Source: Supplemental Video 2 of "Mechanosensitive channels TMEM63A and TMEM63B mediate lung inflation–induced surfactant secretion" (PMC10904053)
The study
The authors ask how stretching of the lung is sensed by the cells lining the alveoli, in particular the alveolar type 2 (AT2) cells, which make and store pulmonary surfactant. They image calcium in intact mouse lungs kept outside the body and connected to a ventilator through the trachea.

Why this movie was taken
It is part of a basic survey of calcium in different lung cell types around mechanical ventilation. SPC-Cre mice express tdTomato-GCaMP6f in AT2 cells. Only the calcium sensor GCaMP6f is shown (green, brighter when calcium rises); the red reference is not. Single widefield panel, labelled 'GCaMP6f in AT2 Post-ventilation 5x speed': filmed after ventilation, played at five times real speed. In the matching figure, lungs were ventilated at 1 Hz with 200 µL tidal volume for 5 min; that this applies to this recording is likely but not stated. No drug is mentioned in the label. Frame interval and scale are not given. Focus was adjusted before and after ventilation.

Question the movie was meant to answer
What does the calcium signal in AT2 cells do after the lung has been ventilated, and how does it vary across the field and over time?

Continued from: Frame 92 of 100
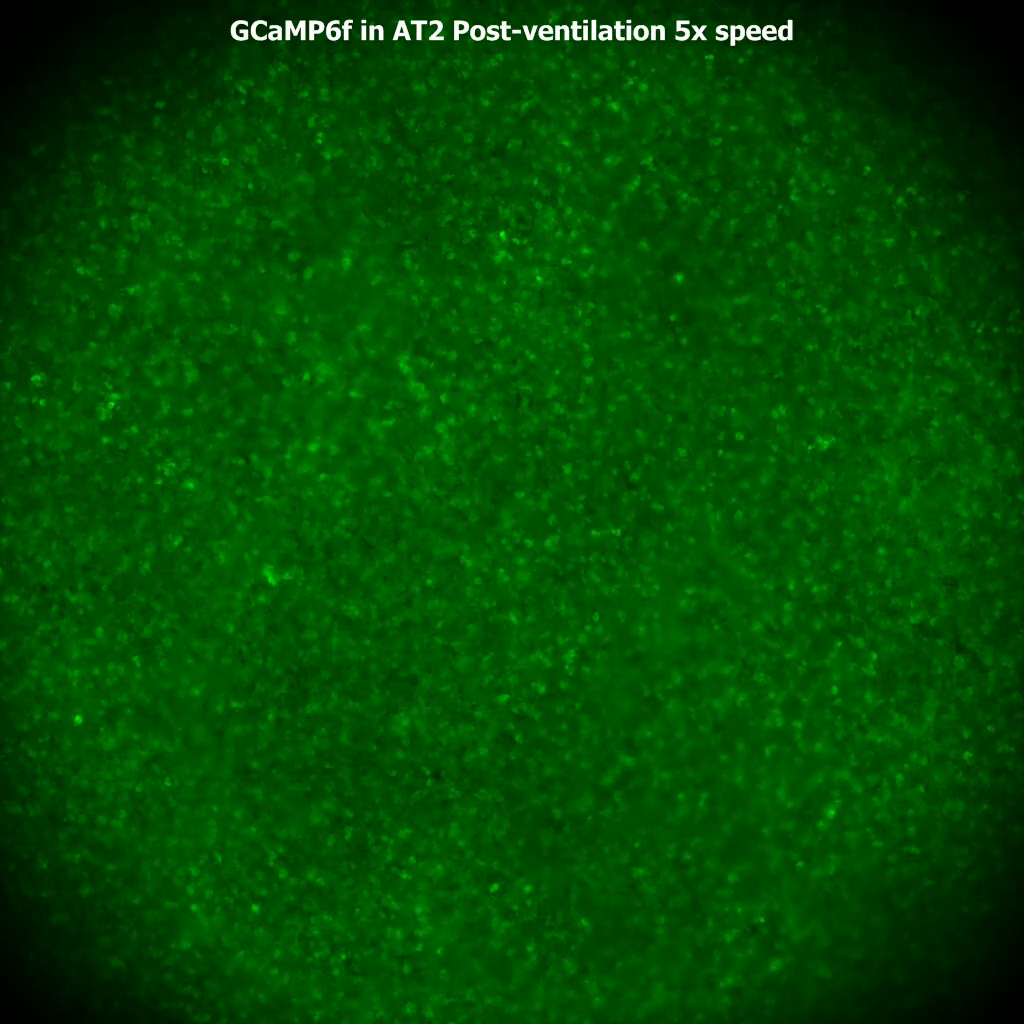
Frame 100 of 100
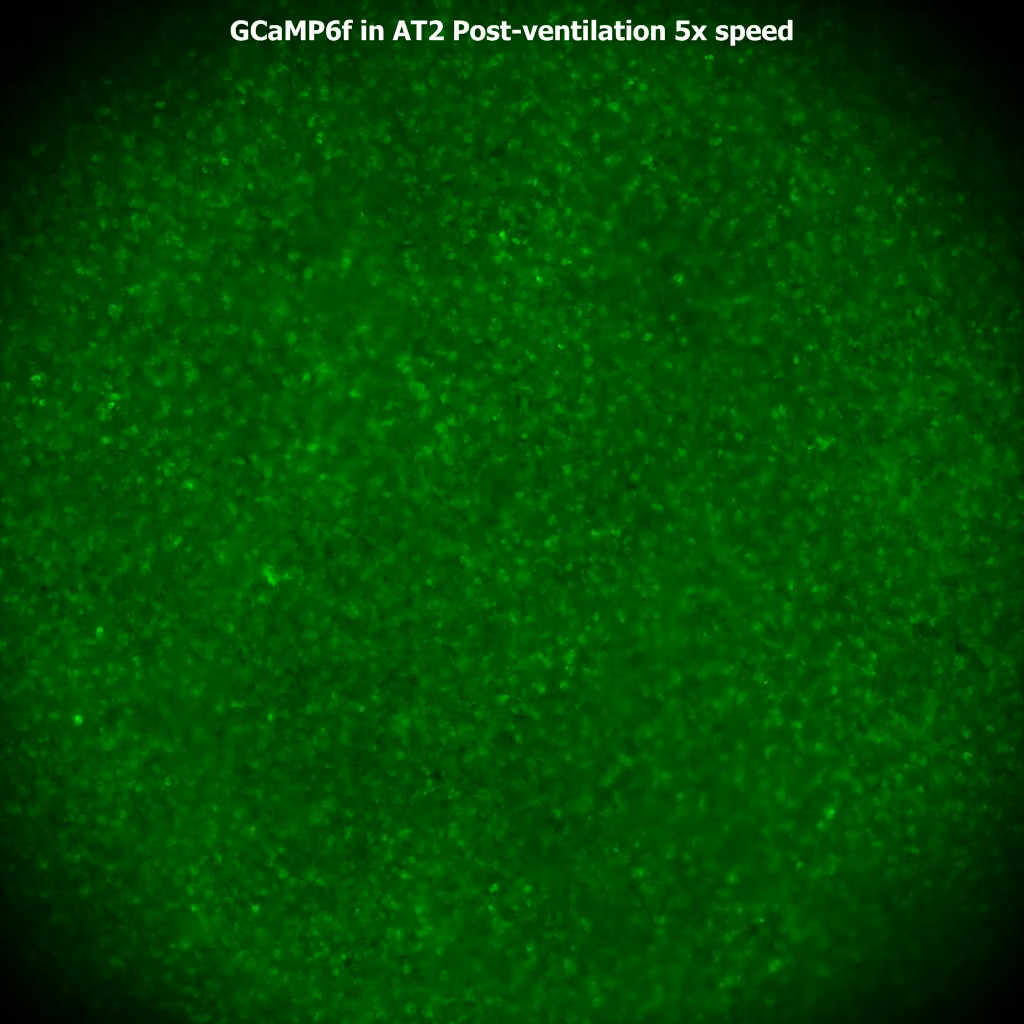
AT2 cells are still starting new calcium rises as the recording ends, while those that fired just before decline only slightly. Near the left edge, a cell that had fired around frame 20 brightens again by about frame 96. A dim cell right of and above the middle appears at about frame 95, and farther right a nearly dark one switches on abruptly at about frame 98; others start near the middle and in the lower field. Twelve cells end this short interval clearly brighter against their surroundings and only one clearly dimmer, as expected when rises are quick and recovery is slow. In the short row near the middle, the right-hand cell has begun to fade but the left-hand one is still at its peak, so neighbours that rise close together recover separately. The compact group to the right dims a little but remains visible, and the lower-left cell stays bright. No wave spreads from any of the new sites.

Across the movie, AT2 calcium activity is sparse, asynchronous and recurrent, with occasional local groups and some cells firing twice. Such rises could support surfactant release, but secretion was not imaged. Without a pre-ventilation period here, the movie by itself shows continuing activity, not that ventilation increased it, nor which cell sensed the stretch.

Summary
AT2 cells store surfactant in lamellar bodies; in other preparations, a rise in cytosolic calcium promotes its release. Here, in a lung at rest after ventilation, a changing minority of AT2 cells raises calcium while most change little. Rises are spread across the field and start throughout the movie rather than in bursts separated by lulls: about 200 strong ones among some 1,370 spots, in every interval. Onsets become somewhat rarer, falling by roughly 40% from the first quarter to the end when weaker rises are counted too, but new cells still switch on at frames 95 to 98. A typical strong rise takes about 4 frames and loses half its height in about 12, as expected if entry or store release is overtaken by clearance. Some cells fire twice, such as one left of and above the middle (frames 36 and 70) and a group near the right side (frames 47 and 88). Some neighbours rise together, but no travelling wave is visible. A left-hand cluster stays bright, with modest dimming, so sensor level may contribute there. The frame interval is not given, so real durations are unknown.

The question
After ventilation, AT2 calcium remains active: individual cells and small groups rise and recover across the field, mostly out of step. Variation between cells and over time is clear. Fewer cells stand out at frame 100 than at frame 1, and onsets thin out, so activity may be slowly declining; the whole field also dims evenly by about 10%, to which bleaching or focus could contribute. This movie has no pre-ventilation period. In the companion pre-ventilation recording of AT2 cells, with similarly sharp spots, the same measure finds one strong rise among about 1,050 spots, so the activity here probably follows from ventilation. That is one recording of each, of apparently different fields. Neither shows whether AT2 cells sense stretch themselves. In live mouse lungs a 15-second hyperinflation also caused transient AT2 calcium oscillations (PMC9529882).

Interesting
1. Small groups brighten together, near the right side around frame 47 and again by frame 88, with partly different members. Close neighbours start within 4 frames of each other somewhat more often than shuffled onset times predict (15 pairs against about 9), with no excess at greater distances. ATP, which stretched AT1 cells are thought to release (PMC3792447), gap-junction signals, or similar stretch could explain this. Confidence is low to moderate for the grouping and low for the cause. Repeat in more lungs, then apply apyrase or a gap-junction blocker.

2. Some cells fire again after full recovery, for example at frames 36 and 70. Eleven of 187 strong responders show two strong rises. They may be more excitable, or sit where a signal lingers. Confidence is high for the repeats and low for the cause; a longer recording would show whether they oscillate. Image for longer, then block store release or remove external calcium.

3. Rises are fast and recoveries slow, and cells that start together fade at different times (frames 47 to 66). Cells may differ in entry, store release or clearance, including mitochondrial uptake, which limits AT2 cytosolic calcium after hyperinflation (PMC9529882). Confidence is moderate; unresolved fast oscillations could resemble a slow decay. Image faster, normalise to tdTomato, and follow lamellar-body release in the same cells.

